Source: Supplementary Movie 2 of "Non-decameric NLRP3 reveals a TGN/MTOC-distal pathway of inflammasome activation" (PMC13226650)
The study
The authors work on NLRP3, a protein that senses cell stress and can build an inflammasome, a signalling complex that triggers cytokine release and cell death. They ask how its assembly state and location in the cell relate to its activation, comparing the full-length human protein with a version lacking the 40-residue linker encoded by exon 3 (Δexon3).

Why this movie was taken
It shows the Δexon3 protein live, for comparison with full-length NLRP3 filmed in the same way. The cells are human THP-1 macrophage-like cells (PMA-differentiated) without their own NLRP3, given Δexon3 NLRP3 fused to mNeonGreen (green). Microtubules are stained with SiR-tubulin (magenta). Cells were primed with LPS and stimulated with nigericin, which causes potassium loss, during imaging. Three stacked panels show the same field: merge (top), microtubules (middle), NLRP3 (bottom). Confocal, 63x objective. The printed clock runs from 00:00 to 01:08, read as hours:minutes; with 86 frames this is about 48 s per frame. The exact moment of nigericin addition on this clock is not stated. No scale bar is visible in the frames supplied.

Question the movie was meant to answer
Does the distribution of Δexon3 NLRP3 change after nigericin and, if so, when and where relative to the microtubules?

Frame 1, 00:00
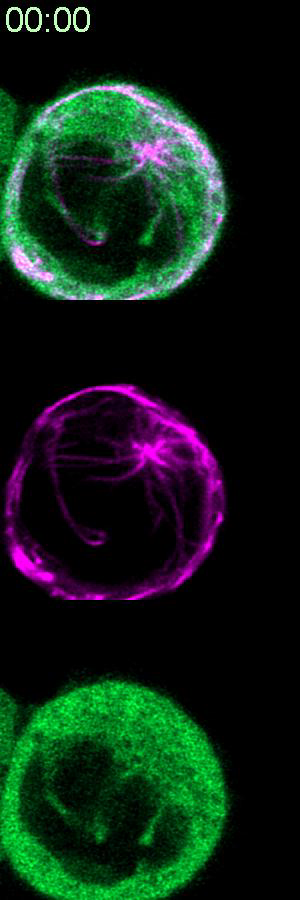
This macrophage-like cell uses NLRP3 to sense stress: LPS primes the pathway, and nigericin, a K+/H+ ionophore, triggers it by letting potassium leave. In other work, full-length NLRP3 forms inactive cage-like oligomers that associate with Golgi-derived membranes, and active NLRP3 seeds ASC and caspase-1 assembly, often as a single speck near the centrosome. The exon 3 linker, between the PYD and NACHT domains, carries basic residues implicated in membrane binding and helps hold the cage together. Removing it therefore tests whether NLRP3 can still gather, and where, without those contacts.

For now Δexon3 NLRP3 looks unassembled at this resolution: mNeonGreen fills the cytoplasm almost evenly, with no speck or Golgi-like patch, though small oligomers would also look diffuse. The protein is largely excluded from the big, dark nucleus; the brighter streaks inside its outline are probably cytoplasm in nuclear folds, since microtubules run along or near some of them. SiR-tubulin shows an intact array, with microtubules radiating from a juxtanuclear aster, presumably the centrosome, and bundled beneath the rounded cortex. NLRP3 is not enriched at that aster or along the filaments. The cell is intact and shows no sign of NLRP3 activation, so this serves as the baseline, although the clock does not say when nigericin arrives.

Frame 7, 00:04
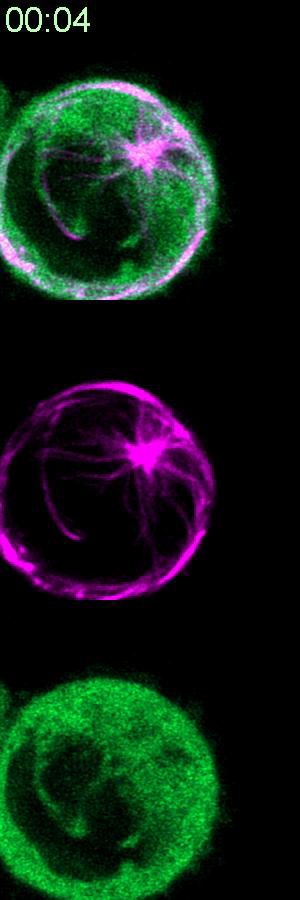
The microtubule array is becoming more concentrated around its organising centre, while Δexon3 NLRP3 stays dispersed. From about 00:02 the juxtanuclear aster grows from a loose star into a dense, bright focus, with microtubules still radiating from it and the cortical bundles intact, so the network is not simply depolymerising. The centrosome may be anchoring or nucleating more microtubules, or existing ones may be gathering there. A small focus shift that brings the centrosome into the optical section could give the same look, and continued SiR-tubulin uptake could add to it.

NLRP3 does not follow: mNeonGreen shows no speck or enrichment at the aster. Small NLRP3-poor patches become clearer in the cytoplasm near it, probably vesicles or vacuoles that exclude the protein. Nigericin can swell endosomes and Golgi compartments, but these patches alone cannot show that it has been added. The microtubule change is therefore not yet accompanied by visible NLRP3 assembly.

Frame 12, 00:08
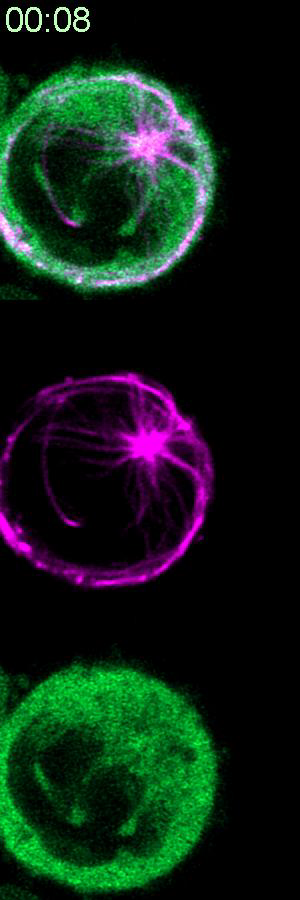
Δexon3 NLRP3 brightens briefly at the microtubule aster, but no assembly takes hold. At 00:05 mNeonGreen at the aster's centre reaches about 30% above the cytoplasm, and by 00:08 it has faded almost to the cytoplasm's level. A speck should instead persist and grow as it draws in surrounding protein. The weak patch was more likely a passing fluctuation, or a small NLRP3 pool around the centrosome or Golgi moving through focus.

The aster is largest at 00:05–00:06, just when the NLRP3 patch is brightest, and has contracted slightly by 00:08, with microtubules still fanning into the cytoplasm and over the nucleus. The joint peak favours the centrosomal region passing through the optical section. The slight contraction argues against steady SiR-tubulin uptake as the main cause of the earlier brightening, although the aster is too bright on the display to follow its true intensity. Stain bleeding into the NLRP3 channel is unlikely, because the aster was almost as bright at 00:04 without any NLRP3 patch.

One small NLRP3-poor compartment near the aster now has a sharper round outline, consistent with a vesicle or vacuole, but not proof of nigericin-induced swelling. The curved microtubule inside the nuclear outline still follows an NLRP3-containing streak, which supports a cytoplasm-filled nuclear fold. A well-organised centrosomal array is therefore not enough to concentrate this variant lastingly.

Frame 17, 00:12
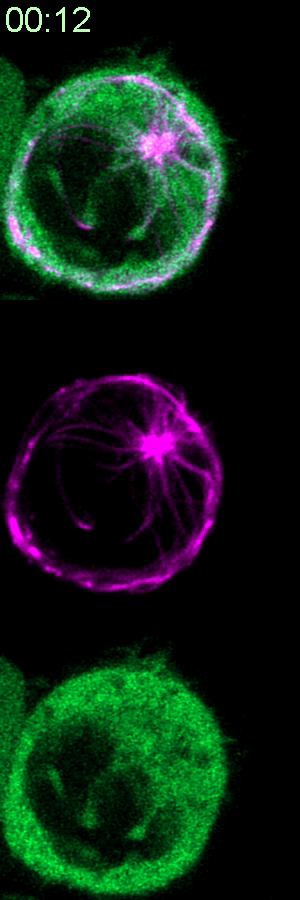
Δexon3 NLRP3 still does not assemble visibly: mNeonGreen stays spread through the cytoplasm, with no lasting enrichment at the centrosomal aster or along the microtubules leaving it. Several small NLRP3-poor compartments now lie between the aster and the nearby cortex, in place of the single sharp round one. They are probably vesicles moving through the optical section, and they do not establish a nigericin response.

The microtubule array is being rearranged locally. The filament curving along one nuclear fold fades until mainly its end stands out, while another becomes clearer beside the opposite fold. Filament turnover or small shifts out of focus could both explain this. NLRP3 persists in the first fold as its microtubule fades, which favours trapped cytoplasm over binding to the filament.

The cell surface extends thin, NLRP3-containing projections without obvious microtubules, probably actin-based filopodia or ruffles. The cell retains its cytoplasmic NLRP3 and shows no lytic swelling, so there is no sign of pyroptosis.

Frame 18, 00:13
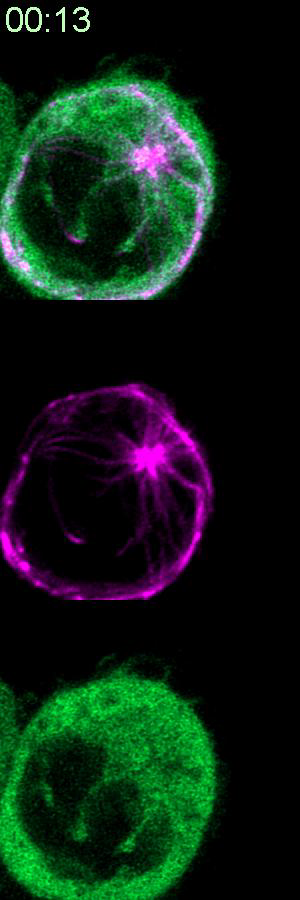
Δexon3 NLRP3 has not changed state: mNeonGreen still fills the cytoplasm evenly, with no speck or enrichment at the aster. The cell and the edge of its neighbour shift together by a similar amount within about a minute, while the cell's internal layout stays the same. That points to movement of the dish or stage rather than migration. Adding nigericin could cause such a jolt, but that is a guess.

The optical section probably changed slightly too, so the apparent lobing of the aster and the clearer filaments arching over the nucleus are not safe evidence of microtubule remodelling. This view does support a lobed or deeply folded nucleus: NLRP3-containing cytoplasm reaches inward between darker lobes, and microtubules from the aster run along some of these clefts. The short, bright microtubule segment stays at the end of its fold, so it was not lost in the earlier fading. The surface projections persist and the cell keeps its cytoplasmic NLRP3, so there is still no sign of lysis.

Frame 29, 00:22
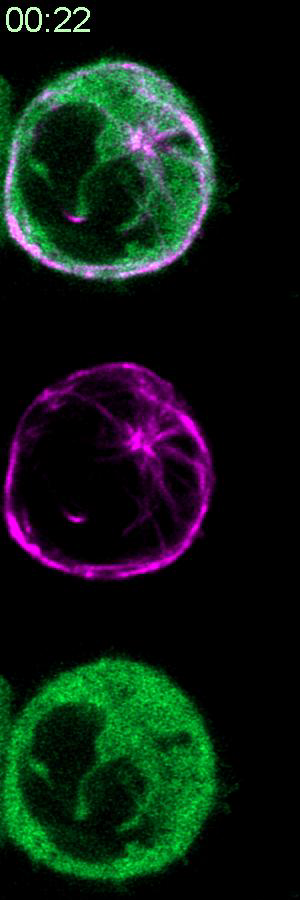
Δexon3 NLRP3 still does not assemble, even as the cell around it starts to change: mNeonGreen remains diffuse, with no speck at the aster.

The cell rounds up between about 00:17 and 00:22. Its flattened shoulder fills out, the cortical microtubules settle into a smoother ring, and several surface projections disappear from view. Rising cortical tension or weakening attachment could cause this, probably as a stress response, although the cell also shifts in the field and the focal plane may move with it.

NLRP3-poor compartments between the aster and cortex become larger and clearer by 00:22. Swelling or merging vacuoles would fit nigericin's ion exchange across acidic membranes, but the protein forms no bright rim around them, so there is no visible membrane recruitment.

The aster stays dense until about 00:20, then looks looser and dimmer, while filaments over the nucleus fade. Microtubules may be releasing or depolymerising there, but a wider cytoplasmic wedge between the nuclear lobes suggests a different optical section. The cell keeps its cytoplasmic NLRP3, so it has not lysed.

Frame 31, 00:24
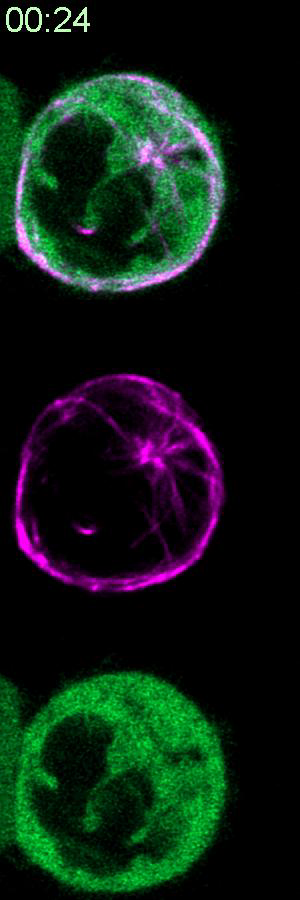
Δexon3 NLRP3 remains dispersed. mNeonGreen fills the cytoplasm without a lasting speck, and it is not clearly enriched at the aster or along the filaments leaving it.

The microtubule network is thinning at its centre while holding elsewhere. The aster's dense focus opens into two closely spaced bright lobes, and its bright area shrinks by about another fifth since 00:22, while filaments still reach the cortex and the smooth cortical ring persists. The SiR-tubulin signal over the whole section hardly changes, so bleaching does not explain it. Microtubules may still be releasing from the centrosome, as suggested at 00:22, or the densest part of the aster may be leaving the optical section, but the array as a whole is not coming apart. The lobes could be a separating centriole pair, or simply bundles converging there.

The NLRP3-poor compartments beside the aster shrink and break into smaller patches instead of continuing to enlarge, so the swelling suggested at 00:22 is not progressive. Vesicles moving through the section, or a slight focus change, probably explain this better. NLRP3 still forms no rim around them.

The cell stays rounded, and it moves together with its neighbour, which points to drift rather than migration. It keeps its cytoplasmic NLRP3, so its membrane has not visibly failed.

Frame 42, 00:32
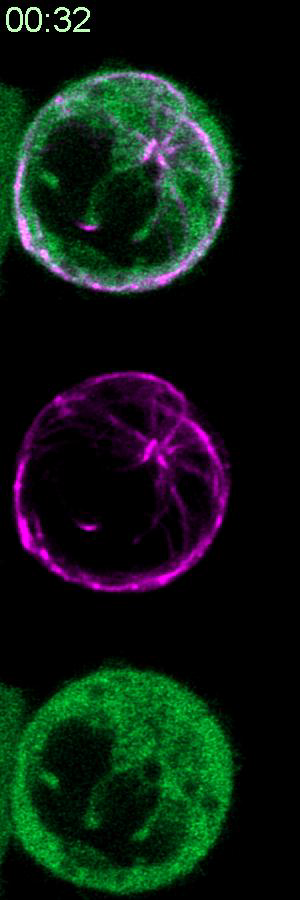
Δexon3 NLRP3 still shows no assembly, although the cell's compartments are now changing. Small, round, NLRP3-poor compartments become more numerous from about 00:27, spread from the aster toward the cortex, and one sits between the aster and a nuclear lobe by 00:31. This spread revives the idea of vacuolation, which the 00:24 note played down. Swollen endosomes or Golgi-derived vesicles would fit nigericin's ion exchange, but their identity is unknown. NLRP3 forms no rim around them and no speck at the aster, so any membrane stress is not visibly recruiting this variant.

The microtubule ring indents on the aster's side while NLRP3-filled cytoplasm bulges smoothly beyond it. The cortex there probably expands or blebs without microtubules following. The cell profile widens slightly, through mild swelling or a changed optical section. The aster keeps its two bright lobes, and microtubules running from it bend more. The cell retains cytoplasmic NLRP3, so there is no visible lysis.

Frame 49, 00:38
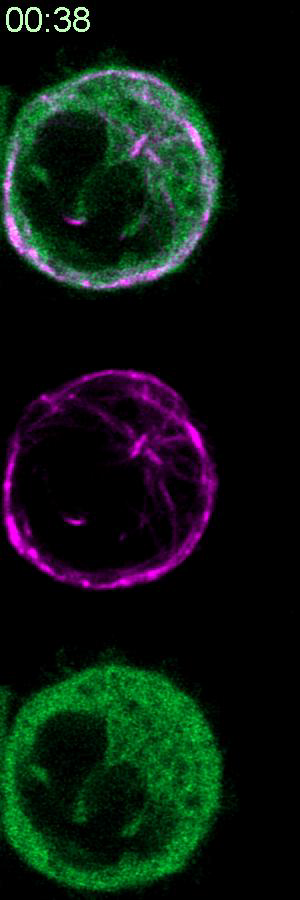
Δexon3 NLRP3 stays dispersed while the microtubule cortex partly recovers its shape. The indentation on the aster's side becomes shallower by 00:38, with fine filaments spanning the region, and the NLRP3-filled bulge outside it is less prominent. Probably the bulge is being pulled back by cortical actomyosin, or microtubules are growing into it, though a slight focus change could contribute. The cell profile does not widen further, so the mild swelling suggested at 00:32 has not progressed.

The round NLRP3-poor compartments persist near the aster and cortex through about 00:36, then look smaller or less distinct. They are probably vesicles moving through the section, and sustained vacuolation is not established. mNeonGreen still forms no rim around them.

The aster's two rod-like elements keep their spacing, with microtubules still radiating, so the centrosomal array remains organised but attracts no NLRP3 speck. Nuclear lobes and folds remain intact, and retained cytoplasmic NLRP3 argues against lysis.

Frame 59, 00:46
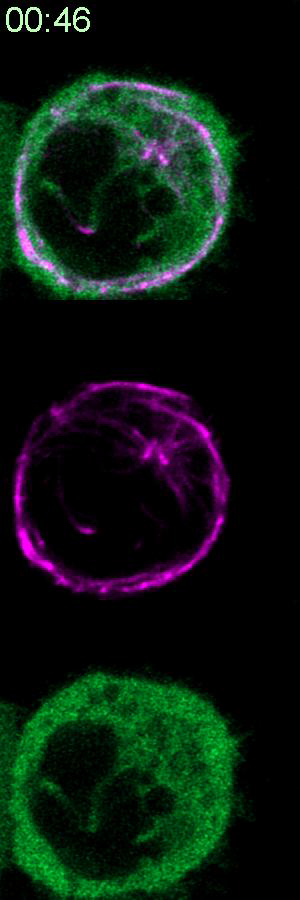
Δexon3 NLRP3 still does not gather, even as the cytoplasm around the nucleus rearranges. Between about 00:44 and 00:46 a large, round, NLRP3-poor body becomes distinct beside the nucleus, below the aster. It could be a swollen vacuole, which would fit nigericin's ion exchange, or a nuclear lobe newly cut by the optical section. The nuclear clefts lengthen and thin at the same time, and the long microtubule beside the nucleus fades, so a focus change probably contributes. Smaller round compartments also become clearer near the cortex, keeping vacuolation plausible. The mNeonGreen around these bodies is no brighter than ordinary cytoplasm, so it gives no evidence of membrane recruitment.

The aster's paired rods hold until about 00:44, then look shorter and more fragmented, although fine microtubules still radiate from them. NLRP3-filled cytoplasm extends farther beyond the microtubule ring in places, suggesting renewed cortical expansion or a different section. Cytoplasmic NLRP3 is retained, so there is no visible lysis.

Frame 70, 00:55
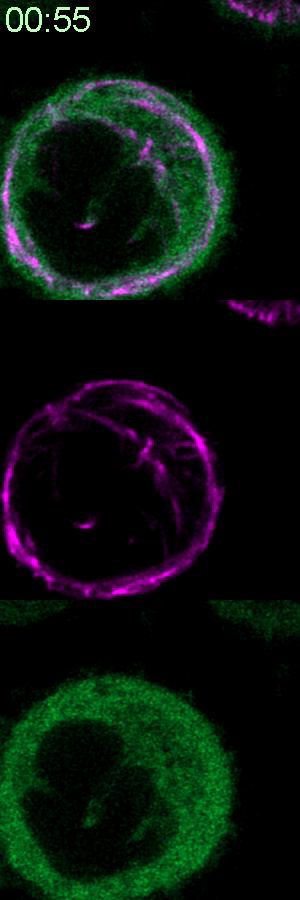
Δexon3 NLRP3 stays dispersed through another nine minutes, with no speck at the aster and no enrichment along its microtubules. The paired rods are clear again for most of the interval, with filaments fanning out, so the fragmentation suggested at 00:46 was not lasting breakdown of the centrosomal array.

Most of the change comes in the last minute. At 00:54 the clefts between nuclear lobes and the large round body beside the nucleus are still distinct. By 00:55 the clefts shorten, the small NLRP3-poor compartments lose contrast, and the fold microtubule breaks up visually, leaving its bright end. Such a joint change suggests a new optical section more than simultaneous nuclear and microtubule remodelling, although rapid swelling of the nucleus could also flatten its clefts. The round body blends into the nuclear outline, which favours a nuclear lobe over the swollen vacuole proposed earlier.

mNeonGreen also dims by roughly 5–8% between 00:54 and 00:55, faster than its slow fade over the preceding hour, which is probably bleaching. A focus change or the start of swelling could explain the step; slight leakage cannot be excluded. The cell still holds its cytoplasmic NLRP3 inside an intact outline and microtubule ring, so lysis is not evident.

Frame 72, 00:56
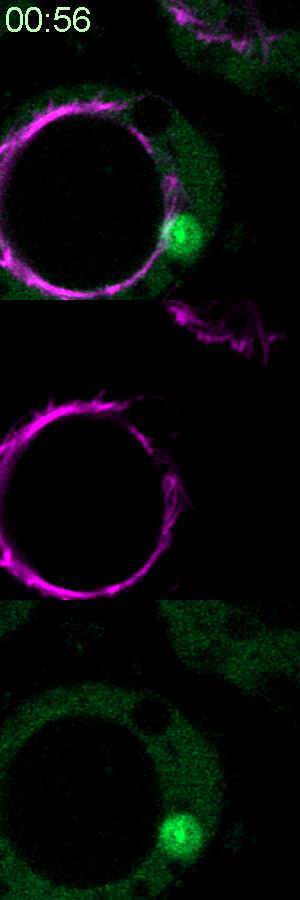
Δexon3 NLRP3 finally assembles, abruptly and away from the centrosome. Within about a minute and a half, evenly spread mNeonGreen gives rise to a small spot in the cytoplasm, then one round speck with a bright core. Its apparent width is probably exaggerated by defocus and brightness. The remaining cytoplasm dims by more than half while the neighbour does not, which fits a nucleated assembly drawing in the soluble pool, probably with ASC (not labelled here). Swelling or some leakage must add to this, because the cytoplasm is already dimmer when the spot is still small. So this variant can gather without the exon 3 linker and without a visible earlier membrane patch.

The first spot already lies where the speck will grow, against the microtubule ring. In that same frame the aster's rods, now pulled into a bent bundle at the nuclear edge, can still be recognised nearly half a cell diameter away, with no NLRP3 gathered on them. The speck therefore did not form at the aster and then move. A few loosened bundles converge near the spot, but they look like ring microtubules peeling inward rather than a second organising centre. By the next frame the aster can no longer be made out.

The whole cell changes too: nuclear clefts vanish, leaving a smooth round nucleus encircled by microtubules, while NLRP3-filled cytoplasm widens on the speck's side around a clear vacuole. Osmotic swelling from ion flux is likely, perhaps early pyroptosis. The shortening clefts at 00:55, attributed mainly to focus, may have been its onset.

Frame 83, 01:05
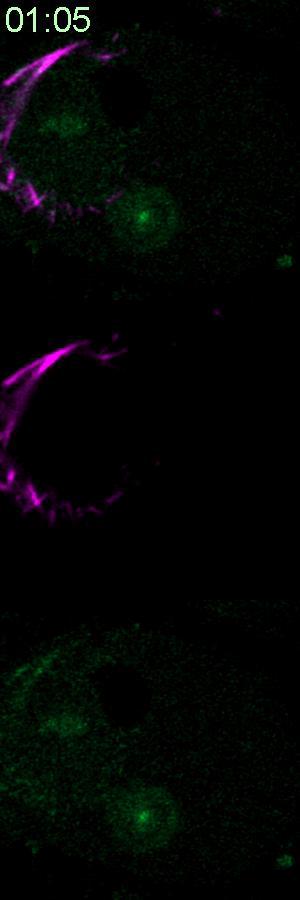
The cell is dying in the way expected of pyroptosis, and the Δexon3 NLRP3 speck outlasts the cytoplasm that made it. By 00:58 the cytoplasm balloons on the speck's side and loses mNeonGreen; by 01:00 little soluble NLRP3 remains. Dilution contributes, but this loss suggests leakage, probably through membrane rupture: in other work gasdermin pores alone do not release proteins as large as lactate dehydrogenase (PMC12547243), and this fusion is of similar size. This supports the early pyroptosis suggested at 00:56.

The nucleus stops excluding NLRP3 from about 00:58, so its envelope has probably become leaky; a punctum, then several and a patch, appear within its outline, perhaps nucleolar binding or overlying material. The first vacuole fades from view after 01:00, while a second, darker one grows beside the nucleus. This second compartment excludes NLRP3, so its membrane probably still holds.

Microtubules fragment and disappear first on the speck's side, leaving bundles at the far edge. The speck persists without nearby filaments, but dims into a broad halo around a compact core, perhaps loosening or defocusing.

The neighbour follows: by 01:00 its soluble NLRP3 falls, a speck appears and its microtubules break up.

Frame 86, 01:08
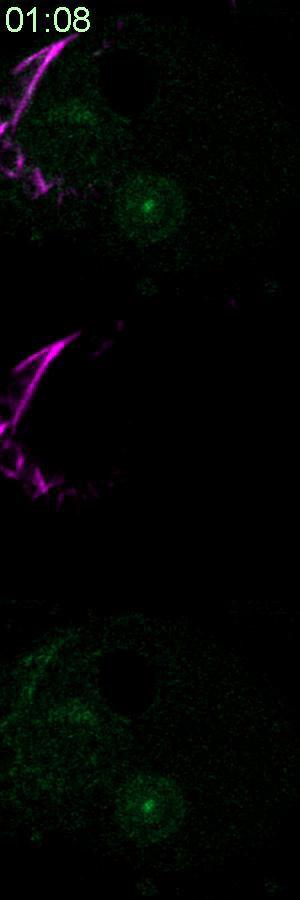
The cell is now a leaky remnant, and little changes except that its last microtubules continue to go. The short fragments nearest the Δexon3 NLRP3 speck fade, while the thick bundles at the far edge persist, probably because bundling slows their disassembly. Faint NLRP3 lies along these bundles, perhaps protein trapped in the remaining cytoplasm rather than bound to tubulin. The large vacuole beside the nucleus still excludes NLRP3, and the weak patch within the nuclear outline persists.

The speck neither dissolves nor spreads as soluble protein and microtubules disappear around it, as expected of a stable assembly. Its core and faint concentric rings look like a defocused bright object, so the halo noted at 01:05 is more likely optical than loosening.

Over the movie, Δexon3 NLRP3 stayed dispersed for about 55 minutes, apart from a faint, passing patch at the aster, then gathered into one speck just before lysis. The speck began nearly half a cell diameter from the still recognisable aster, with no visible earlier accumulation at its site. In this cell, neither exon 3 nor the centrosome was needed as the place of gathering.

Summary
NLRP3 senses stress such as nigericin-driven potassium loss; once active, it nucleates an inflammasome that triggers pyroptosis. Here Δexon3 NLRP3 stayed dispersed in the cytoplasm from 00:00 to about 00:55, with no lasting enrichment on membranes, microtubules or the centrosomal aster. The aster became denser from 00:02 to 00:06, when a faint NLRP3 patch passed through it for a few minutes, and later thinned to paired rods. The cell rounded up around 00:17–00:22, and NLRP3-poor compartments came and went, suggesting but not proving vacuolation.

At 00:55–00:56 the state switched: within about a minute and a half NLRP3 gathered into one bright speck away from the aster, the remaining cytoplasm dimmed, and the lobed nucleus became smooth and round. This is probably nucleated assembly with ASC, which was not labelled. The cytoplasm then ballooned, soluble NLRP3 was nearly gone by 01:00, and microtubules broke up, as expected of pyroptotic lysis. The speck outlasted all this to 01:08. A neighbour followed a similar course by 01:00.

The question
Answered for this cell. The distribution does change, from diffuse to a single speck, abruptly at about 00:55–00:56 and just before lysis. The first spot, at 00:56, lies against the microtubule ring, nearly half a cell diameter from the aster, whose distorted rods are still recognisable in that frame and carry no NLRP3. The speck grows in the same place, so it forms independently of the microtubule-organising centre, as the paper's movie title also states. At 01:08 it persists with no microtubules around it, so it does not need them for maintenance. In the paper's matching full-length movie, NLRP3 already sits in a patch beside the aster at the start, disperses, and then gathers on the aster at about 00:20–00:21; another full-length movie shows a speck away from the aster, so that route is not unique to Δexon3. The delay after nigericin cannot be measured, small oligomers would look diffuse, the view is one optical section, and one cell cannot show how often each route is used.

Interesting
First, the nuclear clefts shorten by 00:55, as the speck is about to appear, and are gone at 00:56. Ion flux may swell the cell before assembly becomes visible, or early gasdermin pores may do so. Confidence is low to moderate, because focus also changed. Fast z-stacks with a nuclear-envelope marker, with and without gasdermin D, would separate these.

Second, microtubules vanish first on the speck's side, while thick bundles at the far edge survive. Local rupture and calcium entry could explain this, or simply bundle stability. Confidence is moderate for the pattern and low for the cause. Calcium and membrane-integrity reporters, with microtubule stabilisation, would test it.

Third, the neighbour forms a speck within about four minutes of the first cell. This may reflect shared nigericin exposure or signals from the dying cell. Confidence is low, with one pair. Comparing speck timing in touching and isolated cells, or triggering one cell by laser, would discriminate.

